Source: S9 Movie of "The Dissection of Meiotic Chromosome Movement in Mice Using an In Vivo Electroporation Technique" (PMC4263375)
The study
The authors electroporate DNA into the testes of living mice so that spermatocytes make GFP-tagged proteins, then film the cells about 24 h later in culture medium at 33°C, attached to the dish. They ask how chromosomes and telomeres behave during meiotic prophase I and what microtubules and actin contribute.

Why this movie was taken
It is the no-inhibitor control (apparently the DMSO one) for a set in which other cells received nocodazole (against microtubules), cytochalasin D (against actin) or both. It shows one wild-type spermatocyte nucleus from a 17-day-old mouse, given as pachytene in the matching figure. Green is both GFP-TRF1 (telomeres, foci) and GFP-SCP3 (chromosome axes, lines); blue is Hoechst-stained DNA, with pericentromeric heterochromatin staining most intensely. Single panel, probably a projection of 7-12 optical sections 1 µm apart. Images every 30 s, stated as 3.5 min; the file has 7 frames. No clock or scale bar is visible.

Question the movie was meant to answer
Without inhibitors, what do the telomeres, the DNA and the outline of the nucleus do over a few minutes?

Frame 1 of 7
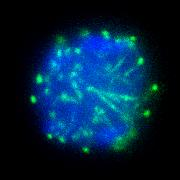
This spermatocyte nucleus is in pachytene, when homologous chromosomes are held together along their lengths by the synaptonemal complex while recombination is completed. GFP-SCP3 marks the chromosome axes, and a few stretches run through the interior as lines. GFP-TRF1 marks the telomeres, and bright foci ring the edge of the DNA, some just beyond the Hoechst signal, as expected for chromosome ends anchored in the unlabelled nuclear envelope. Foci overlying the interior are probably ends on the upper or lower surface, projected onto the DNA, although short axis segments could look similar.

In other work, mouse meiotic telomeres connect through SUN1 and KASH5 across the envelope to dynein on cytoplasmic microtubules, so force made outside the nucleus can pull on chromosomes inside. This uninhibited cell shows what that machinery does before microtubules or actin are removed.

At the start, the telomeres are spread around most of the periphery and are not gathered into a bouquet, which fits pachytene. Mouse centromeres lie close to one chromosome end, and the two strongest heterochromatin masses sit against opposite sides of the nucleus, with GFP foci or patches beside them. The DNA outline is roundish but slightly uneven. A single frame cannot yet show movement.

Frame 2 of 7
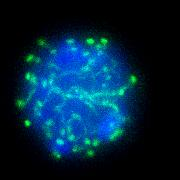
The chromosomes turn together by about 20° anticlockwise within one 30 s interval, while the whole nucleus shifts by roughly an eighth of its diameter. The upper heterochromatin mass swings sideways and the lower one swings the same way round the nuclear centre, so simple drift of the cell cannot explain it. A weaker mass near the lower rim is carried round to the bottom of the nucleus and stands out more there. TRF1 foci on most of the rim also line up after the same turn, as far as they can be matched, so the ends are carried round with the chromosomes and keep their peripheral positions.

The interior SCP3-marked axes swing too, and one now runs across the nucleus and curves toward a focus beyond the DNA edge, probably its telomere. Not everything follows the shared turn: some foci on the flank nearest that telomere find no clear partner, and new ones overlie the DNA, so individual ends or some tilt in depth add to it. The turn could be of the chromosomes within the envelope, of the whole nucleus or of a rolling cell. In other work, losing KASH5 abolishes both chromosome movement and nuclear rotation in prophase I (PMC10071310), so dynein pulling on the ends is a likely driver, but this control alone cannot prove it.

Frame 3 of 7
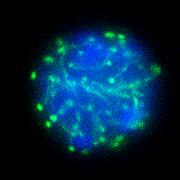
The nucleus now moves mostly as one unit. All three heterochromatin masses travel sideways by similar amounts, and the peripheral telomere and the long SCP3 axis curving toward it go with them. Such a shared shift could come from forces on the whole nucleus or from movement of the loosely attached cell, so it is weak evidence for telomere pulling. A small anticlockwise rotation of about 5° remains, in the same sense as before: telomeres on one flank move down relative to those on the other, while the heterochromatin hardly turns. The contents therefore turn much less than in the previous interval, suggesting uneven motion.

Some telomeres move more independently. On one flank a TRF1 focus now stands farther out than the shared shift predicts, and two foci lie close together below it, though their identities are uncertain. The interior axes also change their apparent spacing and one interior focus brightens, probably through bending or movement in depth. The DNA outline keeps its smoothness and becomes only slightly less elongated, so these local movements do not visibly dent the nucleus.

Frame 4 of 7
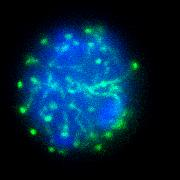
The nucleus again moves mainly as a unit, while its contents turn slightly and some chromosome ends shift against the rest. The three heterochromatin masses, the isolated peripheral telomere and its SCP3 axis share a large sideways displacement, whose cause still cannot be separated from movement of the cell. Beneath it, telomeres on opposite flanks shift in opposite vertical directions, consistent with a small rotation.

The clearest local change is in the close pair of foci noted earlier: one now appears on the rim and the other over the DNA. If these are the same foci, the two ends separated, probably because they are pulled along different paths on the envelope. The bright interior focus near the central axes is also no longer in its expected place, having moved or left the imaged depth.

Two axes now bow apart, one reaching toward the isolated telomere and the other bending around a heterochromatin mass, which suggests flexible chromosomes, although sharper focus contributes. The telomere-marked outline narrows slightly, through deformation or tilt.

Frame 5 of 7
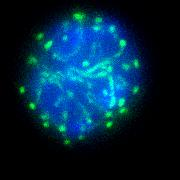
The chromosomes rearrange strongly again, but this time they do not turn as one body, while the whole nucleus shifts in a new direction, mostly upward. Many telomeres on the flank away from the isolated telomere, and on the adjoining upper and lower rim, move round anticlockwise by roughly 10°. The heterochromatin masses hardly follow: relative to the nuclear centre the lower one turns slightly the same way, while the upper and flank masses do not. So the chromosome ends are displaced differently from the large heterochromatin blocks, through local movement of ends or tilt of the nucleus in depth. Dynein pulling through the envelope could do the first and a rolling cell the second.

The axes bend as they move. The one leading to the isolated telomere curves more steeply, and that telomere, if it is the same one, climbs and moves inward over the DNA rather than staying beyond it. Another axis now turns sharply alongside the flank heterochromatin. Separate TRF1 foci appear on that flank where there was a diffuse patch, which suggests that this side has tilted into the imaged depth. An interior focus departs from the shared motion, if it is the same one. The nucleus stays slightly elongated, its DNA now about 15% longer than wide, so the rearrangement goes with only a mild change of shape or tilt.

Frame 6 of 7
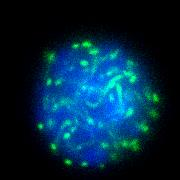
The nucleus lurches by about a quarter of its diameter, the largest shift so far, reversing its earlier upward movement, and its contents rearrange in depth as well as in the plane. Along the flank away from the sharply bent axis and along the lower rim, the likely matching telomeres shift anticlockwise by very roughly 10 to 15°, but other foci fit this poorly, so neither a single angle nor rotation of the whole set can be claimed. The two arms of the central axes also disagree: one becomes slightly steeper, while the sharply bent one keeps its direction.

The clearest local event is on the flank. The bent SCP3 axis, the flank heterochromatin beside it and a small interior focus all stay behind as the nucleus moves, so they rise together relative to its centre, while the lower heterochromatin goes with the nucleus. A group of chromosomes on one surface may therefore be sliding or rolling over the others. The upper heterochromatin is no longer a distinct mass at the top, a brighter region lies nearer the centre, the other axes break into fragments and a small curve, and more foci overlie the interior, all of which fits tilt in depth.

The DNA outline becomes rounder again, so the previous slight elongation was temporary or a matter of viewing angle. Dynein pulling remains a plausible cause, but a rolling cell would look similar.

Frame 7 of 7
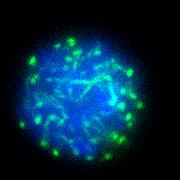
The nucleus shifts again as a whole, partly reversing its last lurch, while its chromosomes turn only slightly. What remains after the shared displacement is a small anticlockwise turn of about 4°, seen alike in telomeres, axes and DNA, so the contents now move nearly as one body and strong rearrangement comes in bouts.

The contents do not follow quite rigidly. The flank heterochromatin, the bent SCP3 axis beside it and the telomeres on that flank all travel less far sideways than telomeres at the top and on the opposite flank. They keep together as a local group and end slightly nearer their own rim, through stretching, sliding or tilt. On the opposite flank, two nearby foci draw together, if they are the same ones. Centrally, a long SCP3 axis now stretches across the nucleus beside an angled one, where fragments lay before, probably because it turned into the imaged depth.

Over about 3 min, telomeres keep rearranging without gathering into a bouquet, and axes bend within a nearly round outline. This fits ends pulled through the envelope, but the inhibitor movies are needed to separate microtubule from actin contributions.

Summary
In pachytene, paired chromosomes run through the nucleus as SCP3-marked axes, with TRF1-marked ends held at the nuclear envelope. In other work, SUN1 and KASH5 link these ends to dynein on cytoplasmic microtubules, and loss of KASH5 abolishes chromosome movement and nuclear rotation (PMC10071310). At 0 min the telomeres already ringed the nucleus. By 0.5 min telomeres, axes and heterochromatin had turned together by about 20° anticlockwise. From 1 to 1.5 min the nucleus shifted mostly as a unit, turning about 5° per interval, with some local telomere movement. Between 1.5 and 2.5 min the chromosomes rearranged strongly but not as one body: many rim telomeres moved anticlockwise, heterochromatin followed unevenly, and tilt in depth contributed. A bent axis and the flank heterochromatin moved as a local group at 2.5 min, during the largest shift of the nucleus. At 3 min the turn was small again, about 4°, and a long central axis came into view. No bouquet formed. Dynein pulling probably contributes, but cell rolling and drift could add to the turning and shifts.

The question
Without inhibitors, telomeres keep moving around the periphery, partly together and partly individually (frames 2 to 7). DNA moves with them at 0.5 min, but the heterochromatin follows unevenly from 1.5 to 2.5 min (frames 2, 5 and 6). The nucleus stays roughly round and smooth. Its DNA outline lengthens mildly, to about 15% longer than wide at 1.5 to 2 min, and is rounder again by 2.5 min, through deformation or tilt. The movie answers this partly. Movement is clear, but the envelope is unlabelled, foci are hard to match across 30 s when rearrangement is strong, and depth is projected. It is one control nucleus and cannot identify the motor. In the companion movies, one nucleus with both nocodazole and cytochalasin D keeps almost the same telomere pattern throughout, so most rearrangement here is not an imaging artefact. Even that nucleus jumps sideways by about 6% of its diameter, so part of each whole-nucleus shift may come from the stage or cell drift.

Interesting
1. An SCP3 axis curves around the flank heterochromatin at 1.5 min, bends sharply beside it by 2 min, and moves together with it at 2.5 and 3 min. Pericentromeric clusters might drag on or anchor chromosomes. Confidence is moderate for the bend and shared movement, low for the cause, since axes may overlap in projection. Tracking centromeric and distal ends separately in 3D would test it.

2. The turning is anticlockwise in every interval where one angle can be measured (0 to 1.5 min and 2.5 to 3 min), while its speed varies about fivefold. In cultured tubules, pachytene spermatocytes instead showed a wiggling rotation (PMC6096571). Unbalanced motor force might persist for a minute or more, or the cell might roll. Confidence is high for the first turn, low for persistence and origin. Cytoplasmic landmarks and bleached marks on the lamina could separate chromosome, nuclear and cell rotation, with faster imaging.

3. Some telomeres stand beyond the visible DNA, notably the isolated one from 0 to 1.5 min, where Hoechst falls to about a third of its interior level. They might sit on envelope pulled outward, or chromatin near the ends may stain weakly. The nucleus with both inhibitors shows similar outlying foci that hardly move, so active pulling is not needed to keep such a gap. Confidence is high for the gap, low for outward pulling. A live envelope marker, with and without dynein linkage, would distinguish these.

